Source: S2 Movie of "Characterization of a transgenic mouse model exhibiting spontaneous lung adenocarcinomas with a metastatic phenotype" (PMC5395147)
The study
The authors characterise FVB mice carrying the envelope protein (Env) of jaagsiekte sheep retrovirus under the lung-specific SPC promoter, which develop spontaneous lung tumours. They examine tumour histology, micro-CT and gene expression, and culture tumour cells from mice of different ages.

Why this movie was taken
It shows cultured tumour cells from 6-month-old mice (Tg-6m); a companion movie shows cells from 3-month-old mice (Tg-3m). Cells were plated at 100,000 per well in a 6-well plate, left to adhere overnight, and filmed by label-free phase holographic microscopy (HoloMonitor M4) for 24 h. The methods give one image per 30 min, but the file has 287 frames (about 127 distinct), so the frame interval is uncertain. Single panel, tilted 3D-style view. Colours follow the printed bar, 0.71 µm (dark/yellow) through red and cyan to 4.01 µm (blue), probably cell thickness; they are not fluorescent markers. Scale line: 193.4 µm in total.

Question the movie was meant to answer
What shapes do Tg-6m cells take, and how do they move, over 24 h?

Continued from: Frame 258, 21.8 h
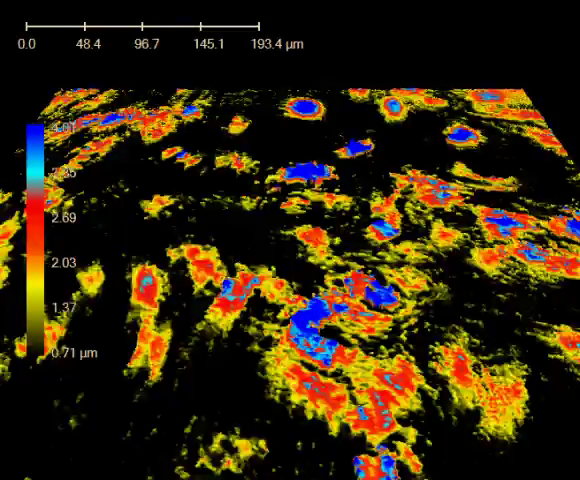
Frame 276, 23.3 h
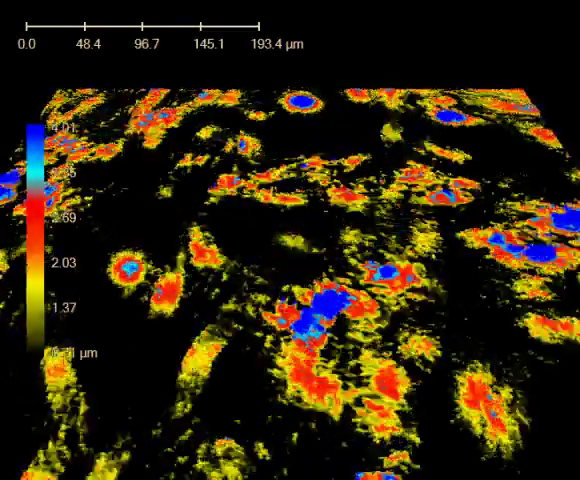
A tumour cell leaves the central group by letting go and crawling. Its core is near 4 µm and a thin arch ties it to the tall curved mass. The arch then disappears, and the cell lengthens and flattens to about 2.7 µm, then nearer 2 µm, ending tens of micrometres closer to the viewer while most neighbours shift slightly the other way. Loss of contact followed by protrusion and spreading fits, and again points to weak cohesion. The mass left behind contracts into a compact block at the scale's top, and the flat sheet beside it splits.

On the left, the forked cell withdraws its fork and becomes an oval, separate from its rounder neighbour, completing its crawling cycle.

Across the open area, the two possible daughters of the isolated oval flatten toward 1.4-2.5 µm among their neighbours. Respreading after division fits, but overlap hides their identities. Farther off, a different body, tall for several hours already, stretches and by the end leaves only strands of 2-2.7 µm, so a rounded cell can also flatten without showing daughters. At the right, abutting cells thicken into two bodies near 4 µm, through contraction, overlap or early rounding.

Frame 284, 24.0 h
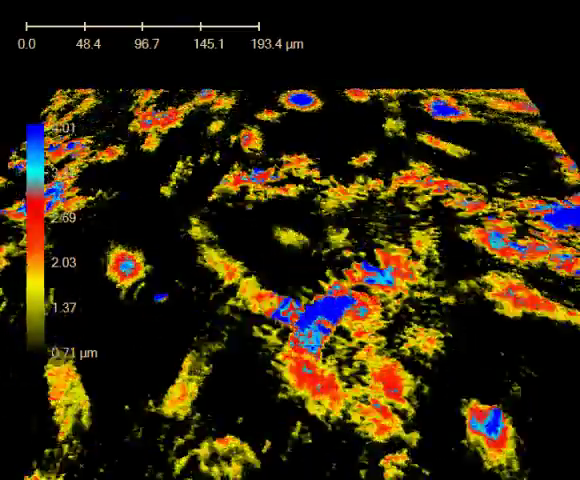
The tumour cells end the film still exchanging contacts and shapes, with all the change falling in one image step. On the left, the small angular cell gives way to a band about 1.4-2.7 µm thick, reaching the tall central block. It has probably extended there, perhaps end to end with another cell. The nearby oval is gone, leaving only a tiny thick speck; it may have joined the band or detached. Another neighbour spreads and bridges to the block.

Nearest the viewer, the flat ridged cell withdraws its far end and becomes compact, its core rising from about 2.7 to 4 µm, which fits actomyosin retraction. At the right, the larger tall body flattens into a chain without clear daughters, so contraction or overlap is likelier than the early rounding I suggested. A flat cell below it extends inward.

Overall, these Tg-6m cells switch among oval, spindle and spread forms, usually protruding before they move, with loose, changing contacts.

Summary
Env-expressing lung tumour cells behave here mainly as loosely connected individuals. They grip the substrate, push out thin margins that are probably actin-driven, then pull the body forward, probably by actomyosin contraction. From 0 to 3.5 h, compact, elongated and clustered cells change shape and crawl in different directions. At about 4.0 and 4.5 h the whole population is replaced, so the first 4.5 h show other fields; from 4.5 h to the end one field is followed, with one image per half-hour. From 4.5 to 7 h, a cell chain loosens into single cells. Between about 7 and 16 h, several cells round up and paired bodies follow. The clearest case runs from about 10 to 14 h: a tall cell gives way to two bodies, which respread and part, very probably by division. A second, on the left at about 12-14 h, repeats the order. From 16 to 20 h, a left-hand pair, perhaps those sisters, travels in contact and changes its order. From 19 to 24 h, flat cells form chains that break, and cells join and leave a central group. Material above about 1.4 µm covers roughly 13% of the view at 4.5-7 h and 19% after 18.5 h, through spreading, division or arrivals. After about 7.5 h the share of that area thicker than 2 µm hardly changes, so cells fill more ground without clearly becoming thicker.

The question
The movie answers partly. Tg-6m cells are compact or oval, spindle-shaped, or broad and ragged, and some become tall and rounded. Single cells switch between these forms, so they are states rather than fixed cell types. The frames at 0, 5.5 and 12.1 h show the mixture. Cells usually move individually, extending a process before the body follows (2-3.5 and 20.3-21.8 h), although one pair moves together (frame at 17.7 h). The clearest travellers cover tens of micrometres per hour. Contacts form and break, and the 24.0 h frame still shows a connected group. Precise speeds and persistence cannot be measured, because of half-hour sampling, field changes and foreshortening. The companion Tg-3m movie shows far fewer, mostly compact cells on a different thickness scale, so one movie each cannot establish an age difference.

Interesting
1. Contacts repeatedly fail, yet one pair stays together while travelling (16.2-19.3 h). This could mean weak or variable junctions, perhaps a partial epithelial-mesenchymal state, or sisters that have not yet parted. I am fairly sure of the short-lived contacts, but not of the cause. Live E-cadherin imaging, vimentin staining and comparison with normal type II cells would test it.

2. Presumed daughters respread, polarise and then separate within a few hours (11.1-14.2 h), while a second presumed pair stays close and later travels together. Rapid recovery of motility could help tumour cells disperse. I am fairly confident in the first division and moderately in the second, but tall paired bodies elsewhere are weaker evidence, because some vanish or appear too far from their supposed parent. Histone and membrane reporters, with lineage tracking and shorter intervals, would test it.

3. Cells cycle between thin spindles and thick, compact bodies without always dividing (clearest at 20.3-21.8 h). This could reflect fluctuating contractility. I am moderately sure of the cycling; a link to Env-driven PI3K-Akt or MAPK signalling is a guess. In human lung cell lines, Env raised Akt phosphorylation but lowered ERK phosphorylation and migration (PMC2922082), so Env need not be what makes these cells mobile. Myosin or ROCK, PI3K and MEK inhibitors, plus Env knockdown, could test it, with confocal height measurements to exclude overlap and phase errors.

